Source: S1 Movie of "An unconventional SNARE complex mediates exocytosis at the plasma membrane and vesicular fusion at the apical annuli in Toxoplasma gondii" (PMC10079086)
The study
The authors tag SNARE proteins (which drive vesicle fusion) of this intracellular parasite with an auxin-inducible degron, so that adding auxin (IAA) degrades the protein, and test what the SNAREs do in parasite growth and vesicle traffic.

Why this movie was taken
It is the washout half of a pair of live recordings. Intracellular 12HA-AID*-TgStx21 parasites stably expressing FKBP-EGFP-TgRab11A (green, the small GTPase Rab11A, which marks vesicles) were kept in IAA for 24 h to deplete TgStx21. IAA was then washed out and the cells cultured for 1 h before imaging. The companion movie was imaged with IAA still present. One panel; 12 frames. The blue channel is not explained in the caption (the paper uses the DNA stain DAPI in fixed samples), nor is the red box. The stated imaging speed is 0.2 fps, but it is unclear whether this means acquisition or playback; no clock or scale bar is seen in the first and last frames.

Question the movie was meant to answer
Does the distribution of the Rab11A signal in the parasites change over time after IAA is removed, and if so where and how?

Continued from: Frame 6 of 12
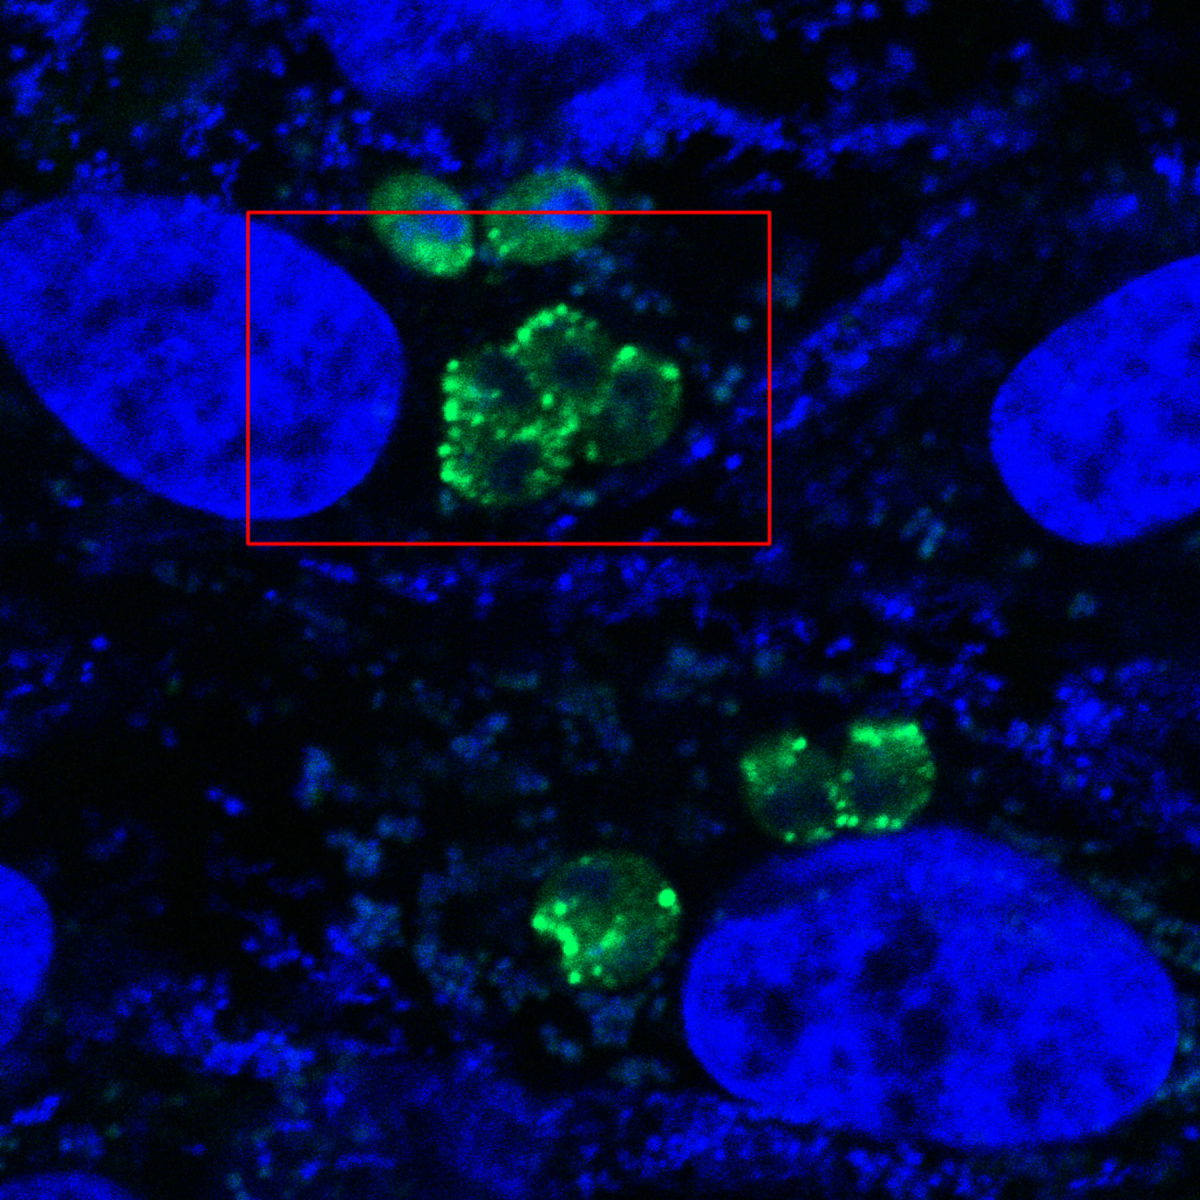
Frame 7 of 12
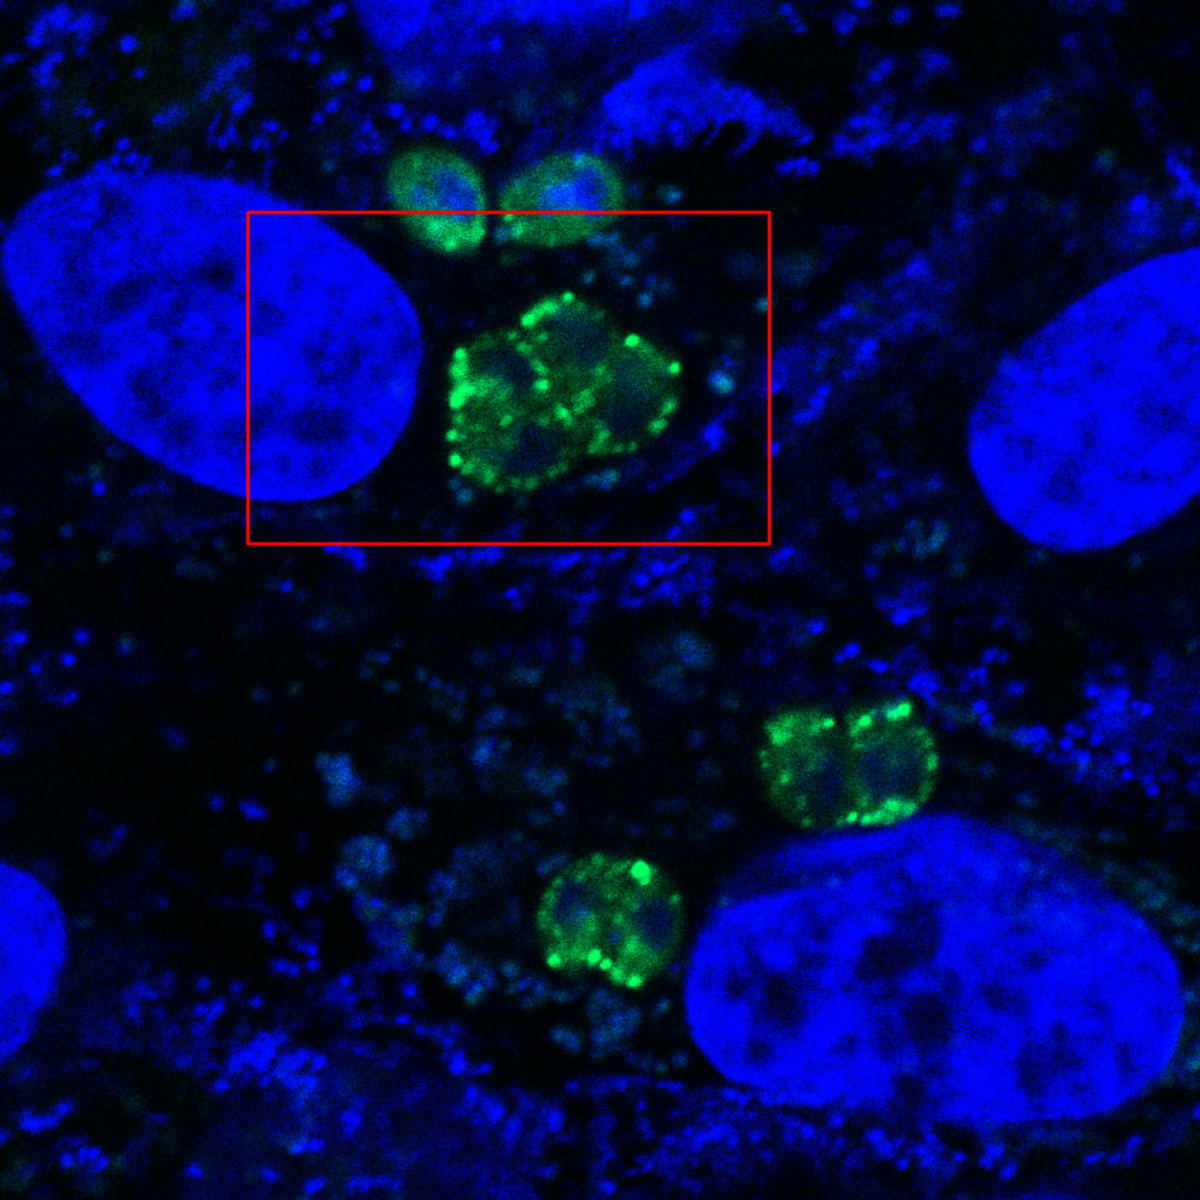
The lower vacuole away from the host nucleus appears to have turned as a unit. Its bright spot has swung by about 35 degrees, and its notch and dark areas have shifted around it in the same direction, so its Rab11A compartments probably stayed at their sites while the parasites rotated. Within that turn, the large cluster at the notch has become a few separate beads. Two dark areas, faintly visible in earlier frames, are now clear and suggest two nuclei. This could be real dispersal of a clump, or the turn may have brought a different section into view.

The boxed rosette keeps its outer beads, but fewer bright puncta remain where the parasites meet, and the lobe farthest from the host nucleus is now more completely outlined. The paired parasites beside the host nucleus meet along a straighter contact with fewer puncta, while their opposite ends stay bright. Rab11A therefore looks more peripheral and finely divided in several parasites, a possible early trend. The upper pair remains mostly diffuse.

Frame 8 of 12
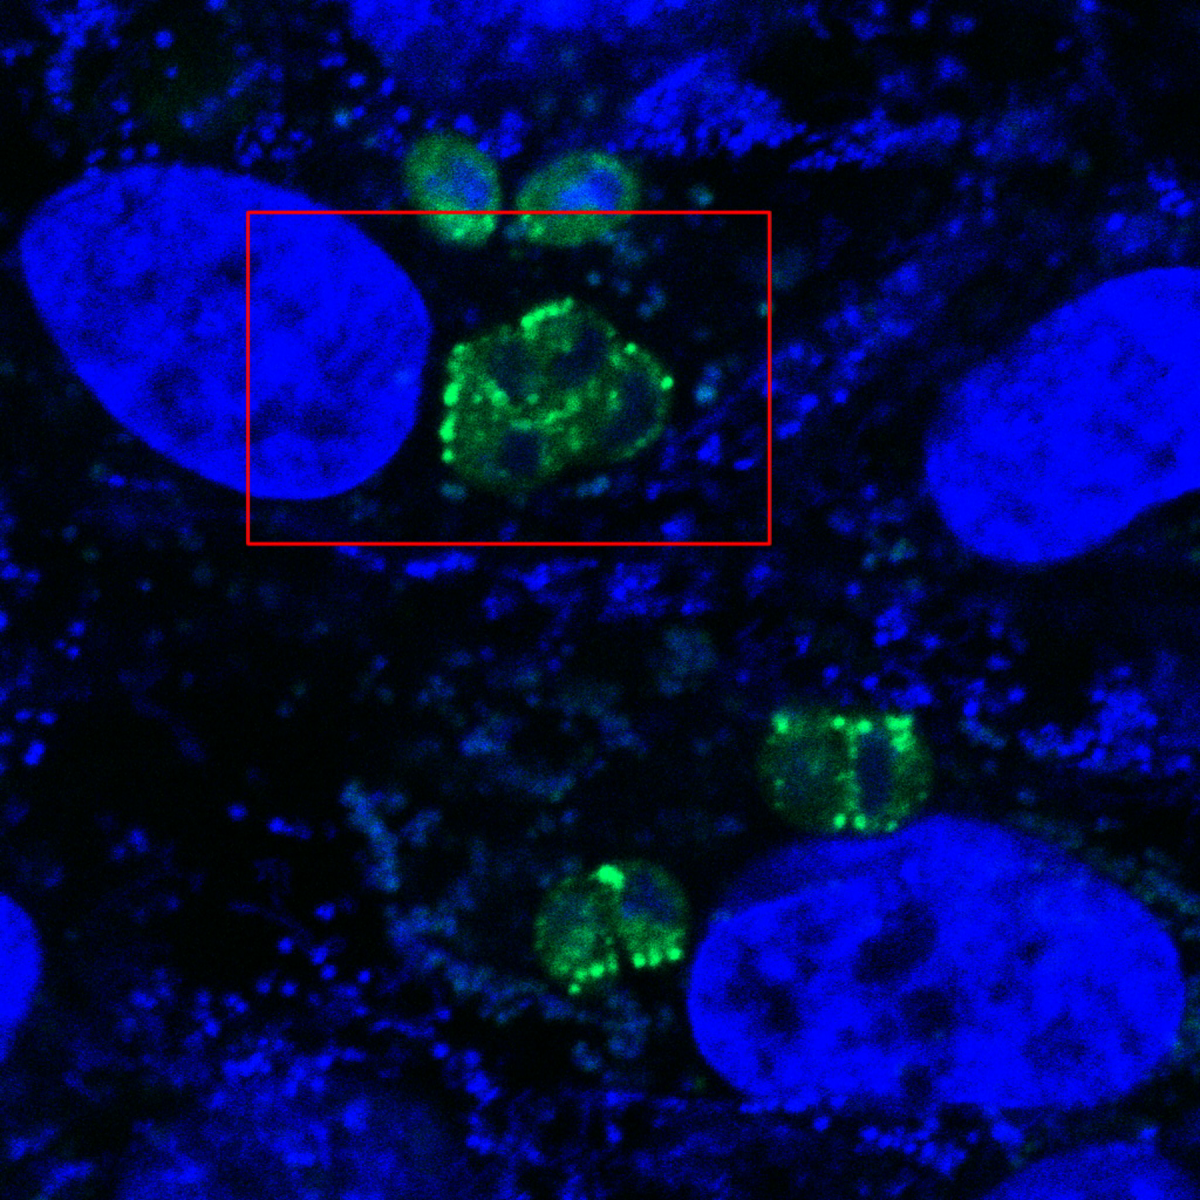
The lower vacuole away from the host nucleus now shows two parasites with a cleft between them, so the notch in frame 7 was probably one end of this boundary. The cluster and cleft have turned together again, by about another 30 degrees in the same direction, supporting rotation as a unit. Rab11A forms beaded rows at both free ends and one bright cluster at the opposite end, where the parasites still meet. If these are sisters joined basally, the rows would be apical and the cluster basal, but no pole marker confirms this.

In the neighbouring pair, puncta line the contact again, and the large clump near the host nucleus is now separate beads. The boxed rosette has become more compact: its chain facing the host nucleus persists, but beads have faded along its far and lower edges. Its cytoplasmic Rab11A has barely risen, so this looks more like a changed section or local rearrangement than release into the cytosol. It reverses the fuller outline in frame 7, so the suggested trend toward the periphery is not uniform. The upper pair is essentially unchanged, and surface clusters elsewhere have not generally dispersed.

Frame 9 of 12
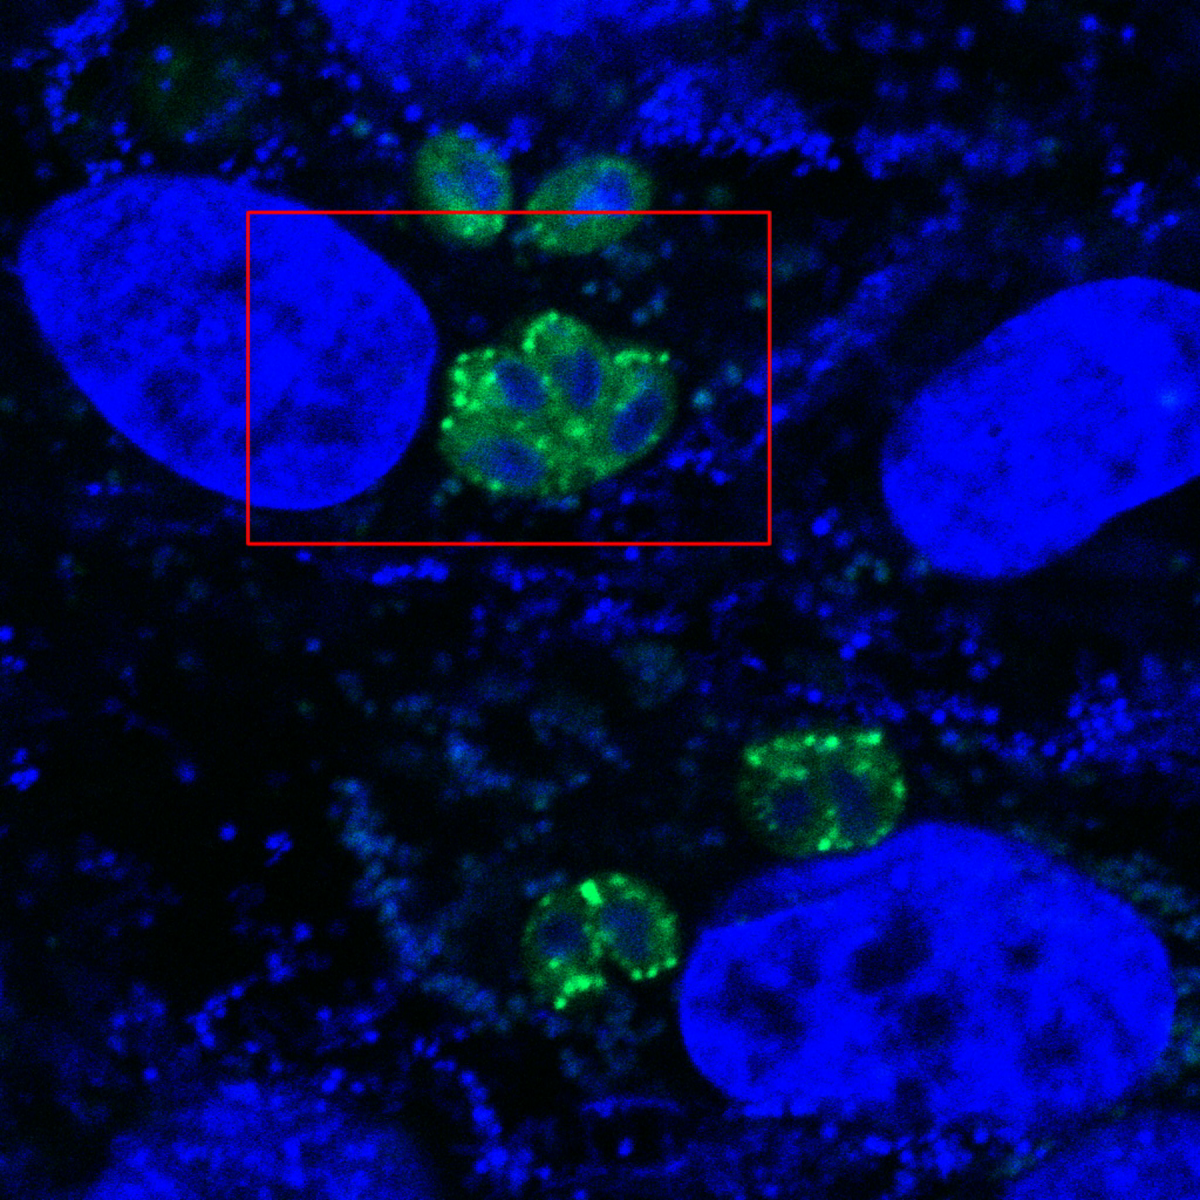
The boxed rosette starts to move Rab11A from compartments into the cytoplasm, ahead of the two lower vacuoles. Its cytoplasmic signal rises by about a fifth, the chain facing the host nucleus shortens to the upper lobe, and scattered weaker puncta replace many bright ones. In the same interval its nuclei take on over twice as much of the second signal, the rosette's outline grows by nearly a fifth and its gaps close, while the host nuclei barely brighten. The upper pair showed the same combination in frames 3 and 4. Vesicle fusion with release of Rab11A could cause the dispersal, but the jump in dye also allows a change in parasite permeability or health; a depth shift could add to the apparent growth.

Each parasite now shows one oval nucleus, which strengthens the case for a rosette of four. In Toxoplasma rosettes, apical ends usually point outward and basal ends meet centrally, so the beads on the outer lobes are probably apical.

The lower vacuoles have not made this switch: their nuclei brighten only modestly. The pair beside the host nucleus keeps its beaded outer row. Its neighbour's cleft has widened, yet the sisters retain the bright cluster where they join and the beads at their free ends.

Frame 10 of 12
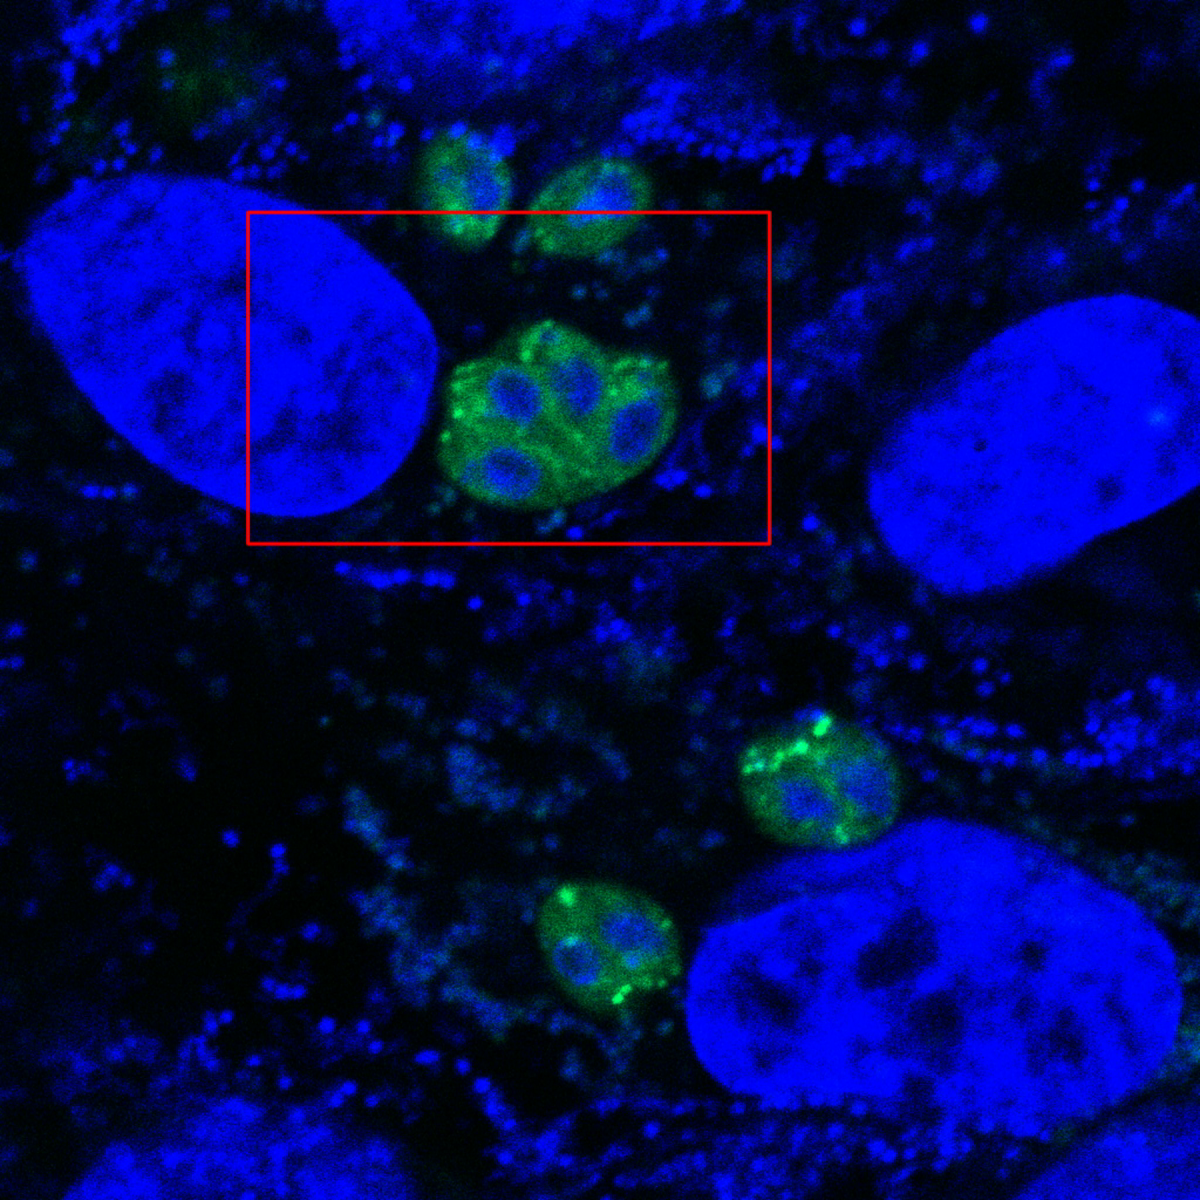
The two lower vacuoles now shift Rab11A into the cytoplasm as well, and the rosette, which began in frame 9, goes further. The rosette has lost most of its bright beads and its central puncta. It has an even cytoplasmic signal around four nuclei, with only small, weaker beads along its upper margin and the side facing the host nucleus. Because those nuclei have kept their arrangement and the total signal is unchanged, a large change of depth or bleaching is unlikely. The lower pair beside the host nucleus gains cytoplasmic signal but keeps a bright row mainly over one parasite. Its neighbour, whose cleft is no longer visible, keeps one bright spot and a few beads opposite.

The nuclei of both lower vacuoles at least double their second signal within this one interval, while the host nuclei hardly change. Each vacuole therefore takes up dye as its Rab11A disperses, at its own time, with the sisters in it changing together. Sisters are known to stay connected and share cytoplasm [PMC5375643], which could explain this. Rabs can be extracted to the cytosol after fusion, so returning TgStx21 may be letting stalled vesicles fuse. Oxidative stress can also promote Rab extraction, as shown for Rab5 in other cells [PMC2043495], so sudden permeability or damage is a real alternative.

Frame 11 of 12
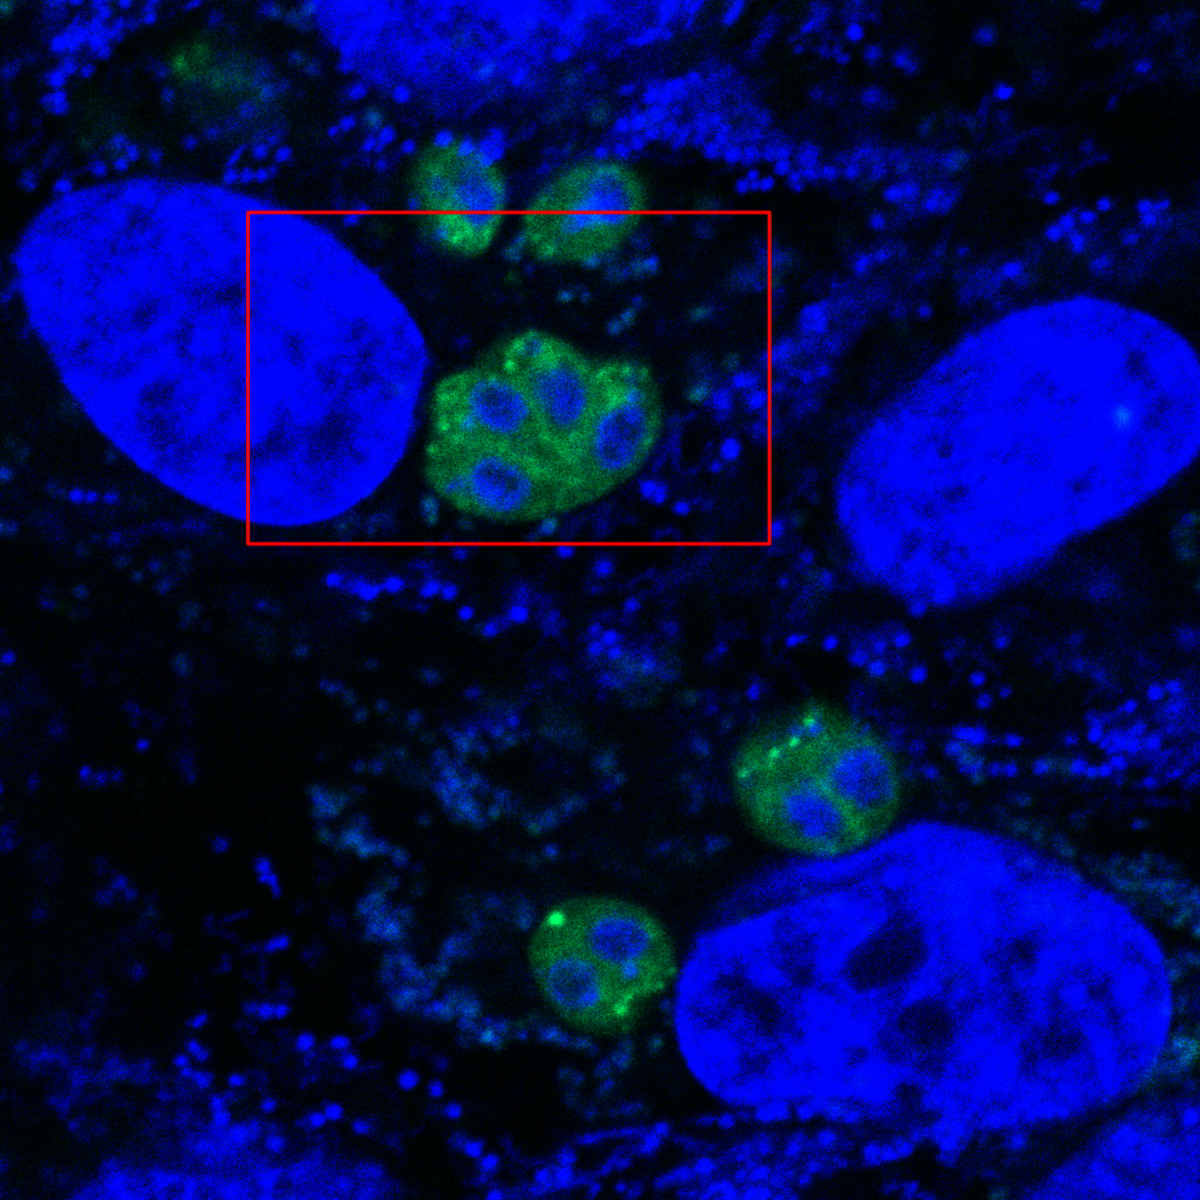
The parasites continue to lose Rab11A from surface compartments, so the shift seen in frame 10 has held and gone further. The lower pair beside the host nucleus changes most: its bright row has dimmed in place to a line of small, separate beads, while the cytoplasm stays evenly labelled, total Rab11A hardly falls and both nuclei keep their arrangement. Fading in place fits compartments fusing or releasing Rab11A better than moving elsewhere as intact clusters, although a slight focal shift could dim them too.

The rosette retains only small, weak puncta, mostly in its upper lobes, around four nuclei in unchanged positions. Its lower neighbour still holds one compact bright spot and a weaker group at the opposite end, so clearance is incomplete and uneven.

Returning TgStx21 could let held-up vesicles fuse, after which Rab11A would be recycled to the cytosol. The parasite nuclei also keep the strong dye signal they gained with dispersal, and the lower pair looks rounder and larger, so altered permeability or failing health could release Rab11A instead. Nothing in this frame separates the two.

